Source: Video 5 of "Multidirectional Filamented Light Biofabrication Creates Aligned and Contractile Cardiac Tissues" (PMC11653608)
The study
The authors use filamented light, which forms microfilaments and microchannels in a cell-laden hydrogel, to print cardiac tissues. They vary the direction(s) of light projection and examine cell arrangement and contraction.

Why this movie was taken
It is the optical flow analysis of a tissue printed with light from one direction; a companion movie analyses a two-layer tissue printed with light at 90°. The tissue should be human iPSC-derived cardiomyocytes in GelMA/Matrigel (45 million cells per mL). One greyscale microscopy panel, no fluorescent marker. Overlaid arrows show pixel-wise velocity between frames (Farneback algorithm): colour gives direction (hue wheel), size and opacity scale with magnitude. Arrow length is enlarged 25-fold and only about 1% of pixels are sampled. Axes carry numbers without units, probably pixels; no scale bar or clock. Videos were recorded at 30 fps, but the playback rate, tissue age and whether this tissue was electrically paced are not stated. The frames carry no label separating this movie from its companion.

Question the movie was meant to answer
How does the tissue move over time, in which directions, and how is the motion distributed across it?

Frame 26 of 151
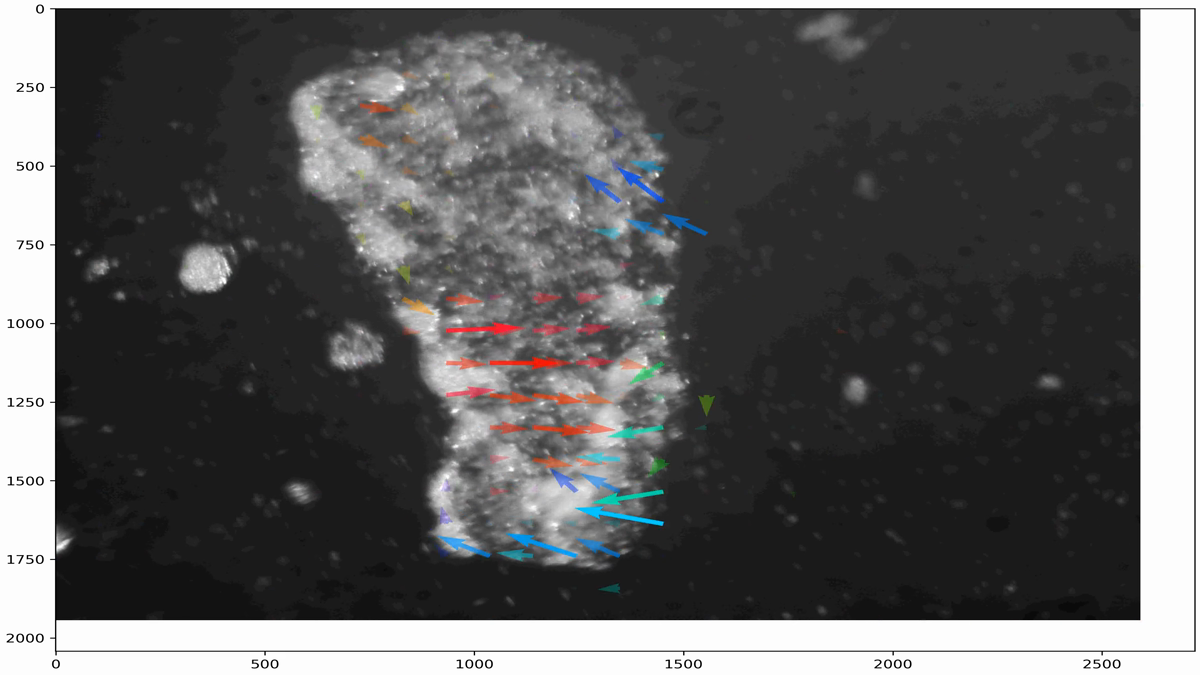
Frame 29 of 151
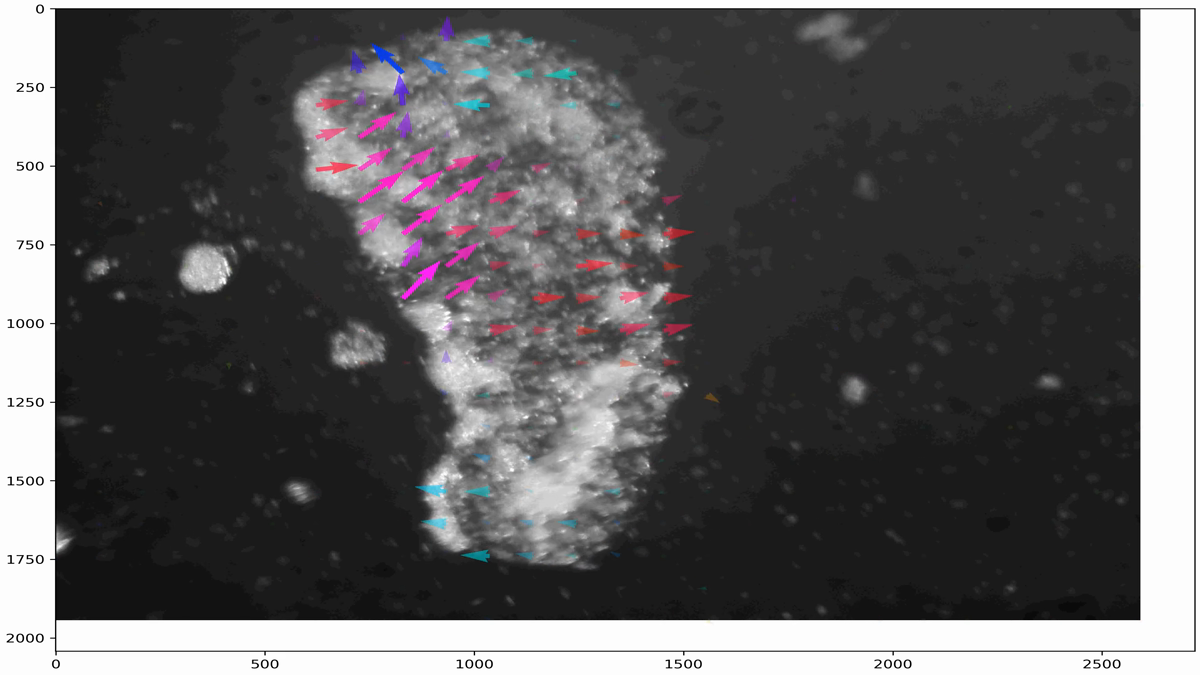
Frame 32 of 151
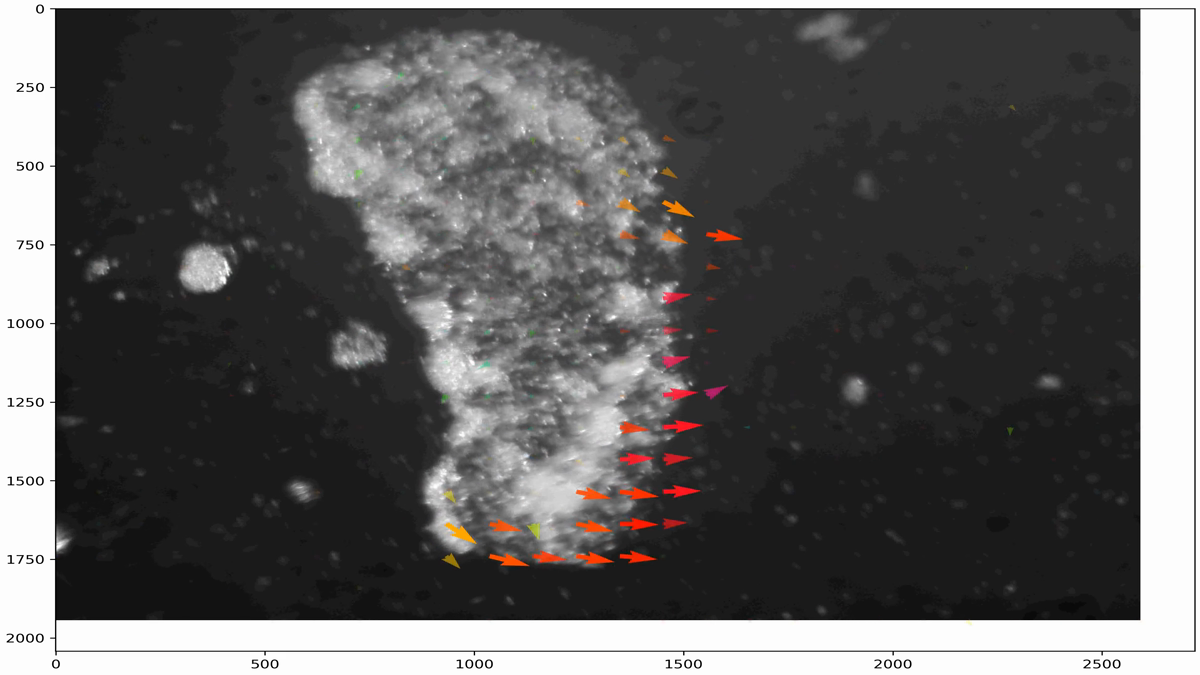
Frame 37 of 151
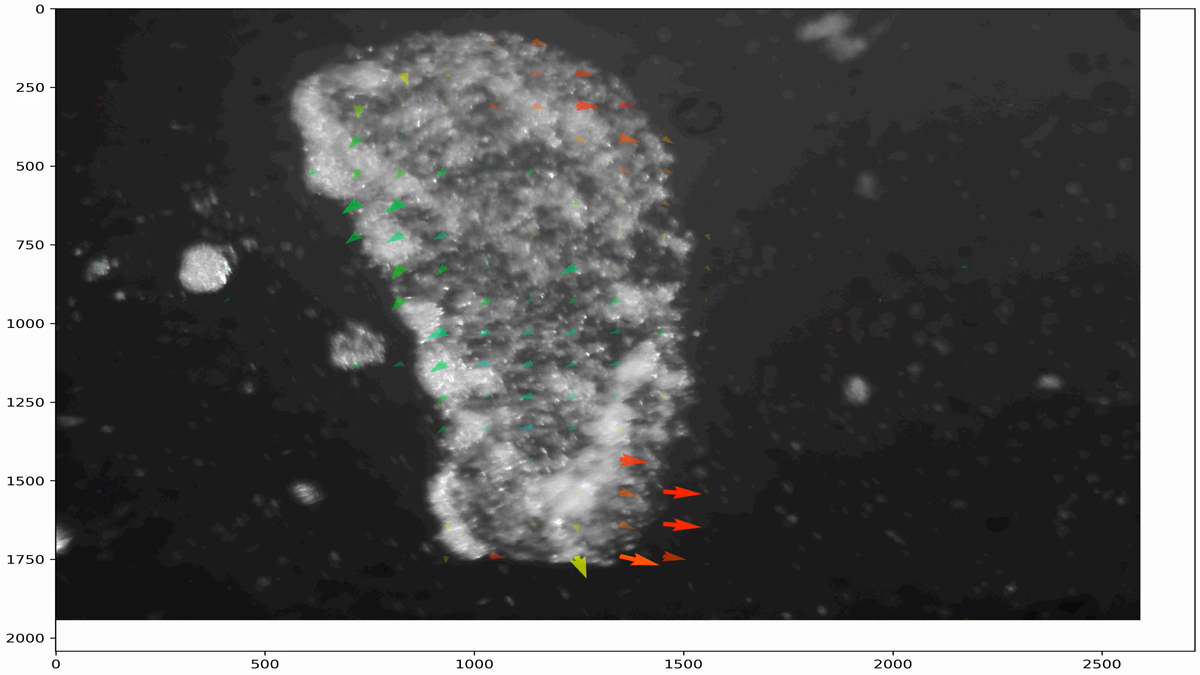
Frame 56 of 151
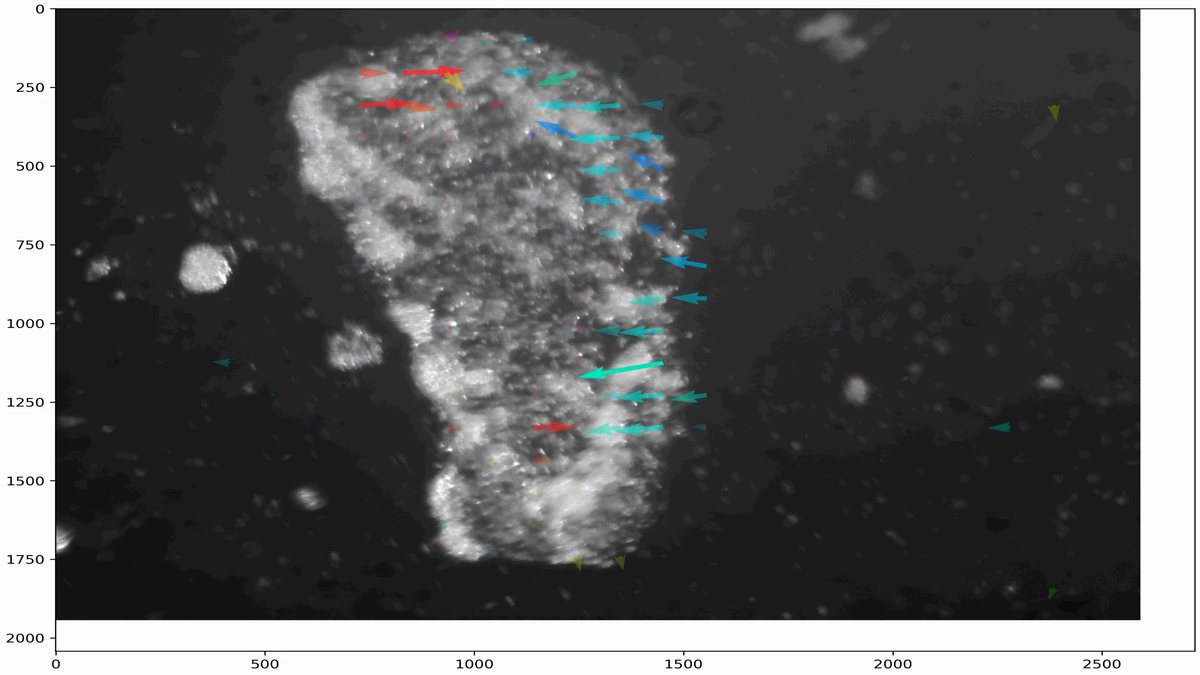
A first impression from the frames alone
The middle narrows by about 15% with almost no length change, so visible area is lost at each beat. The notes measure about 15% narrowing at mid-length and less than 1% length change. Cells and wet gel are nearly incompressible over short times (established), so the lost area should appear as thickening toward the viewer, or water must leave the gel or its microchannels (inference). Collapsing channels could make the printed tissue work as a small sponge that exchanges medium at each beat. Pure thickening is the simpler explanation. The outline near the narrow waist is also partly set by bending.

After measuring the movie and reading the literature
Printed heart tissue narrows without lengthening, losing outline area
In the one directional heart tissue filmed, every beat makes the outline about 12% narrower at mid-length with almost no change in length, so visible area falls by about 6%; whether the tissue thickens, folds out of plane or loses fluid was not measured and cannot be told from this view.

What makes the visible area fall was not tested here: no movie gives thickness during a beat or marks fluid in the channels. What is seen is the projected motion of one directional tissue.

That tissue narrows at each beat without shortening lengthwise. In the main movie, with arrows suppressed, the outline loses 6-7.6% of its area in 4 of 4 beats, while length changes by about half a percent, apart from one frame where a thin edge was lost. Video S3 is the same tissue without arrows and gives 5.4-5.8%. The first reader's 15% is too high for mid-length, which narrows by about 12%; larger values come from a notched row higher up, and a few rows hardly narrow.

Texture tracking inside the tissue, which does not depend on the outline, gives 5.3% shortening across, 0.1-0.5% extension along and about 5% area loss in 3 of 3 beats. A relaxed pair gives zero and artificial stretches were recovered. The mean is therefore trustworthy. The local map is less so, because a sizeable image mismatch remains after alignment.

In that map, about half of the loss lies in a tenth of the tissue, mainly a diagonal band with apparently stretched flanks, in 4 of 4 beats. This suggests tilt or folding, or tracking error there. Sharpness loss supports folding in only 3 of 18 zones, and two zones become sharper. The upper half loses 4.3-4.6% with a weaker band of its own. A few percent of thickening would account for the rest (inference).

The sponge idea is neither supported nor excluded. Of 56 debris spots, 25 move toward the tissue at peak contraction by more than half a pixel, one moves away and 30 hardly move. Flow toward the viewer would be missed, and some spots may be attached. The two-layer tissue loses more area, 8.7%, along both axes while curling, so area loss is not peculiar to the directional print; narrowing at constant length has no independent repeat.

The paper already uses projected area as its contraction measure and shows this tissue's directional contraction in Fig. 5B. It gives no strain split, thickness or volume balance in what I read. Systolic volume loss of 15-20% is published for living heart, and 2D measures of 3D clusters are known to mislead.

The measurement is sound and ordinary. Its cause, most likely thickening with some folding, needs a side view or dye in the channels.

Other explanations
1. Fluid expelled from channels (sponge), as a measurable contributor: about 15%. For: channels are described for the method (2-30 micrometres); no widening along y accompanies the shortening along x; 1 of 56 tracked debris spots, below the narrow tip, moves outward by 0.8 px. Against, weakly: 25 of 56 move inward by more than 0.5 px and 30 of 56 move less than that either way. Inward motion of debris does not test flow toward the viewer, some spots look attached to a clump by the waist, others may rest on the dish, and decay with distance is irregular (one poorly correlated spot 74 px away moves 7 px). So the sponge is neither supported nor excluded.

2. Thickening alone, no folding: about 15% (included as one end of the mixture above). Against: the band of checks, unless it is flow error.

3. Tilt, roll or folding alone, no thickening: about 15% (the other end). The upper half still loses 4.3-4.6%, but it too holds a weaker narrow band and a zone with 13.5% sharpness loss, so folding there is not excluded.

4. Segmentation or arrow artefact: under 3%; S3 has no arrows and interior flow agrees. Threshold 45 gave -8.5% by merging with background and was not used.

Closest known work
Nearest: PMC11653608 (source, opened). Same tissue, directional contraction, area change as a metric. Left as new: only the numbers (about -5% across, about 0 along, about -6% area) and the uneven, crease-like distribution, in one tissue.

PMC8242073 (opened): systolic myocardial volume reductions of 15-20%, tied to vascular fluid; same lost-volume question, but 3D data in perfused sheep heart.

PMC10643565 (opened): 3D multifocal imaging of beating cardiomyocyte clusters; warns that 2D measures can mislead; no area-thickness balance in the passages read.

PMC11065454 (opened): anisotropic contraction of iPSC-cardiomyocytes on micropatterned GelMA; same directional principle, different format.

PMC5343287 (opened): OCT of beating human cardiac sheets; maps beating regions, not thickness per beat, in the passages read.

Searches in checks gave no direct match for beat-driven fluid exchange in printed channels; that is a limited open-access search.

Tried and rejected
Threshold 45 in S3 (merged with background). First debris script failed, redone with normalised correlation: 56 of 70 spots passed, and it cannot see vertical flow. Brightness as a thickness proxy: material brightness rose 2%, correlation -0.31 with local area change; integrated brightness fell 2.5%. Neither is a volume measure in reflected light. Sharpness as a defocus test: mixed across zones. S7 as a replicate: viewed, not measured.

